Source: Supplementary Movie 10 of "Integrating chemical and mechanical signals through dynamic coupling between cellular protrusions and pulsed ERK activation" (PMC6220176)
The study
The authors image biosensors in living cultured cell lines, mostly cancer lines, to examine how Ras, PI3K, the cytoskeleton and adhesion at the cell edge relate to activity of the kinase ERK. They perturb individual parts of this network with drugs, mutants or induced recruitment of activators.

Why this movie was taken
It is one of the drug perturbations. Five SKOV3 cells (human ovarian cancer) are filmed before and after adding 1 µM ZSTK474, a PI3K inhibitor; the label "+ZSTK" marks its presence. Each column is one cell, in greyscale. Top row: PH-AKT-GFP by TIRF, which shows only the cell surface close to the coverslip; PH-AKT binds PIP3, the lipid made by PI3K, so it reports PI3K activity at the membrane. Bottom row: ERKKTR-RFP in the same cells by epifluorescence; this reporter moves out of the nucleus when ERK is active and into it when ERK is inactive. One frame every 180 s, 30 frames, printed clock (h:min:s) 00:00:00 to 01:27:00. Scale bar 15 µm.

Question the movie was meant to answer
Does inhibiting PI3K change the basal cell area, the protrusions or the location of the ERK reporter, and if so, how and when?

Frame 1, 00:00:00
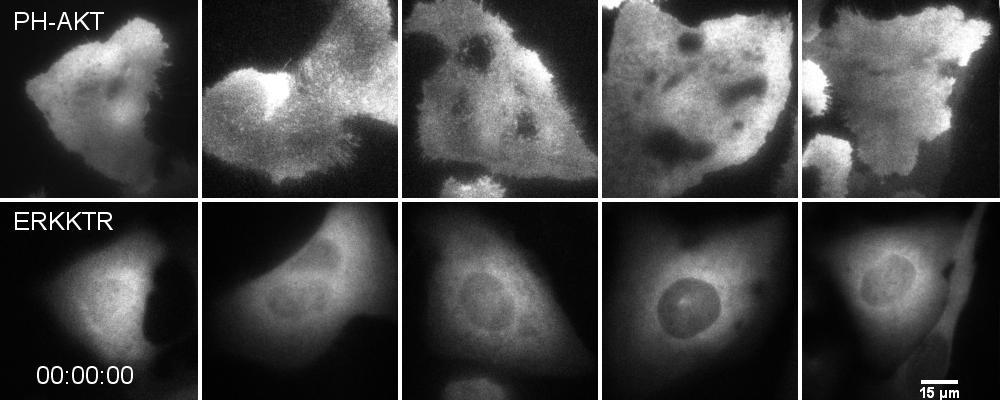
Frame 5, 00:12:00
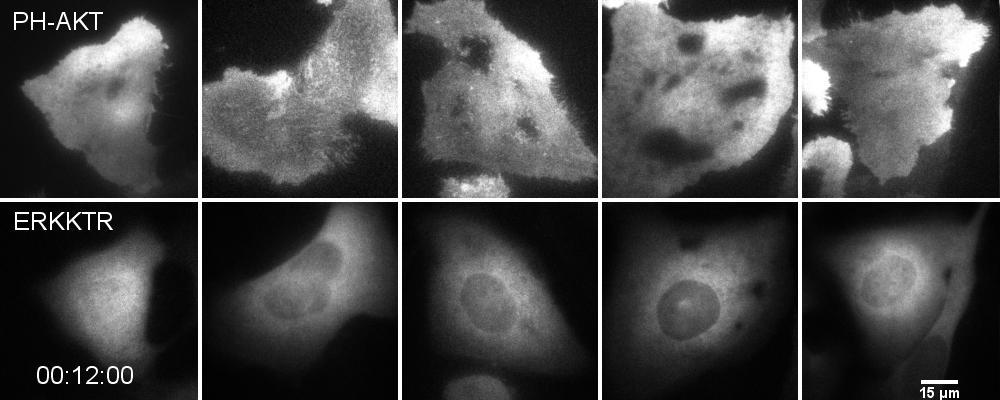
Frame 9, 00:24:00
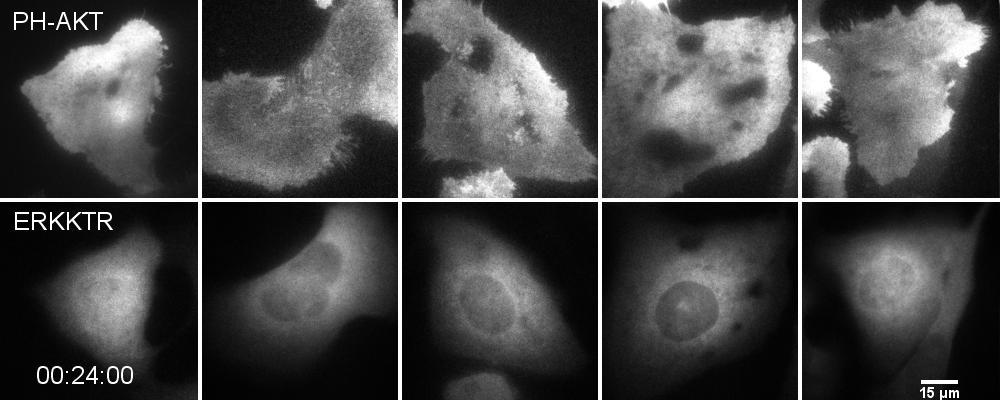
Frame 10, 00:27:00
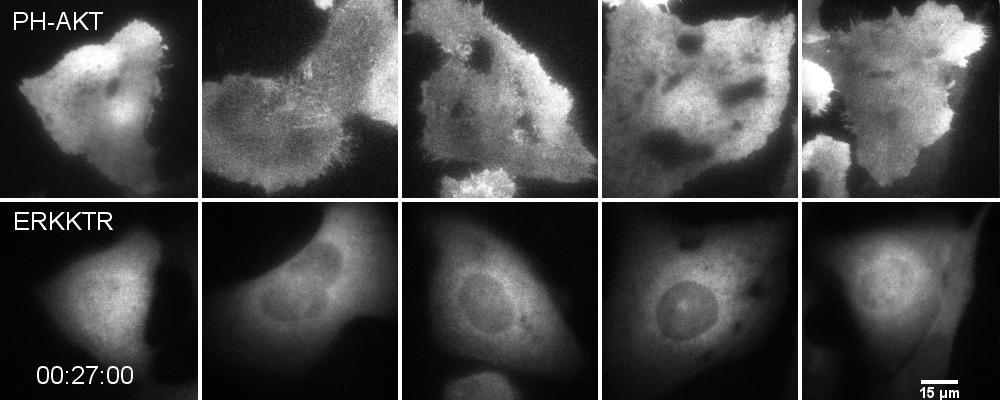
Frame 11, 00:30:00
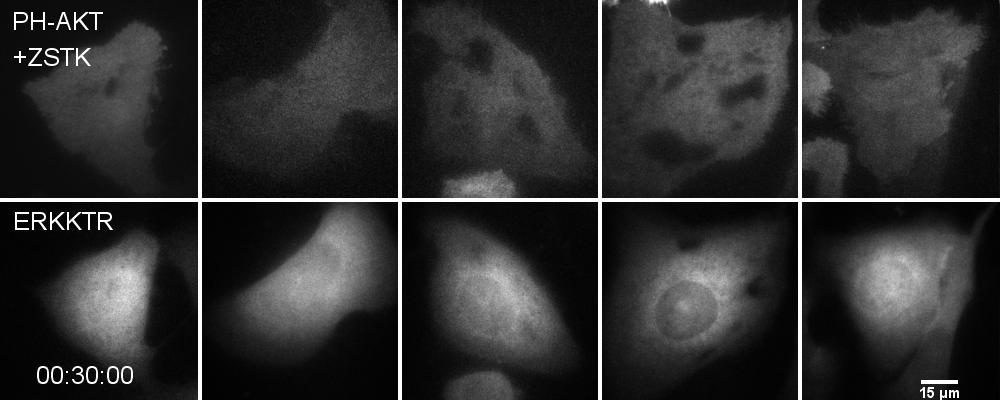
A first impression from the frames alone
Some ventral gaps are dark in both channels, so they may be holes or vacuoles rather than arched membrane. Seen: two of the fourth cell's dark PH-AKT gaps appear to have dark counterparts at about the same places in the epifluorescence ERKKTR row, before and after drug. The large gap below the nucleus has no obvious counterpart. Established: TIRF goes dark wherever membrane lifts off the glass, but epifluorescence collects through much of the cell's thickness. Inference: matched gaps probably contain little reporter at any height, as in a through-cell tunnel, a very thin sheet or a large vacuole, while the unmatched gap fits an arch. The notes treated all gaps as arching. After drug, the slit side becomes ragged, and by about 01:00 to 01:18 it opens toward the outside near the isolated finger-like remnant. PIP3 loss may therefore tear a perforated lamella from its own holes as well as peel it from the rim.

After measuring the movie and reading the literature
Some dark gaps hold unusually little cytoplasm
In one flattened cancer cell, 3 of 7 dark patches at the glass surface also have unusually little cytoplasm above them while the others do not, but whether these are true holes is untested, and after PI3K is blocked one of them joins the outside as the cell edge retreats.

A spread cell looks dark in TIRF wherever its underside leaves the glass, whether it arches up or is missing. The first reader proposed that gaps also dark in the epifluorescence row are holes or vacuoles. No test in this dataset can distinguish those from a thin sheet.

The sorting itself is real but confined to one cell. In the fourth cell, 3 of 7 interior gaps carry less ERK reporter than randomly placed copies of themselves: the gap above the nucleus, the slit and a small third gap. The large gap below the nucleus does not, and neither do 5 gaps counted in two other cells. Only the slit's outer end is low in both rows; its inner half lies beneath thick cytoplasm. The top gap is chiefly a notch in the thick cytoplasm, bridged by a thin band.

Emptiness is not shown. Scaled to the neighbouring body, all three gaps read above the haze measured over truly empty ground, the small gap clearly so. Haze from their other sides was not modelled, so holes are not excluded. The safe statement is that cytoplasm there is unusually scarce.

An ordinary origin is suggested by one untreated SKOV3 cell in Movie 11. A gap dim in both rows sits at the head of a cleft in the cytoplasm, is closed off in TIRF by a bright protrusion, and fills within about half an hour. This is analogy from one case.

After PI3K inhibition the slit joins the outside at 01:00-01:12, depending on threshold. Before that, the rim retreats toward it and the slit does not widen on any of three lines; it narrows, slightly on two and strongly on the outermost. My earlier, larger narrowing was mostly fading contrast. After the join the rim stays put while the slit's outer edge moves outward on two of three lines, so the remaining strip is lost mainly from the slit side, with the caution that the strip is fading. Rim retreat onto a weak place best explains the opening, while the reader's tearing idea may hold for the late phase. This is one event in one cell with no vehicle control, so neither the drug's role nor the mechanism is tested.

The paper plots retraction of basal area, and Supplementary Fig. 5b shows similar unmarked gaps. The nearest opened work concerns endothelial tunnels that open and reseal. What remains is a small addition: TIRF gaps in these cells are not all alike. A z-stack with membrane dye and extracellular dextran would decide it.

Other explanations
1. Thin lifted sheet, no hole (about 35%). For: all 3 gaps read above one-sided empty-ground haze. Against: nothing decisive.

2. Vacuole (about 10%). For: low in both rows. Against: the slit ends up continuous with the outside.

3. All gaps are simple arches under normal cytoplasm. Against: 3 of 7 have a local deficit. It remains the best account of the large gap and the inner slit.

4. Channel misregistration. Against: small-gap centres agree within 2 px.

5. Bead or debris: not excluded for the small round gap.

6. Tearing outward from the slit (about 30% as the main cause of the opening). For: slit-side loss after opening on 2 of 3 lines. Against: no widening on any of 3 lines by frames 19-20. No vehicle control, so a drug cause is untested.

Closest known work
PMC5490010 (passages opened), nearest: tunnels through toxin-treated endothelial cells that open like a dewetting film and close by lamellipodia-like extensions. Same: gaps through or within a thin spread cell. Differs: endothelium, RhoA or cAMP route, openings that widen; here a gap present before drug in a cancer cell joins the outside during PI3K inhibition.

PMC8185649 (passages opened): WAVE complex at saddle-shaped edges, proposed to help seal such tunnels. Differs: no retraction or PI3K inhibition.

PMC10959525 (abstract only): caveolin-1 loss increases tunnels.

Left as new: sorting ventral gaps by cytoplasm content in one SKOV3 cell, and one gap joining the outside. Not found in title and abstract searches.

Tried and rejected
Went against my reading: (a) gap ERKKTR exceeds one-sided haze over empty ground in 3 of 3 gaps, so my earlier statement that the slit end reads as empty is withdrawn; (b) the fixed-threshold narrowing of the slit is largely a contrast effect, and the local half-maximum shows only 21 to 18 and 20 to 15 px on two of three lines; (c) fixed thresholds showed the rim moving to 55 late, the local measure shows it static near 68, so loss from both sides is not supported; (d) no matching gaps in cells 1 and 3 (0 of 5).

Closed ERKKTR minima alone also picked up nuclei and text labels. Separation time of the finger-like remnant was threshold-dependent (frame 27, frame 30 or never), so none is claimed. The outer-line width of 8 px at frames 19-20 is uncertain because the minimum shifts and the flank is fading. Lattice light-sheet Movie 5 gave no usable comparison.

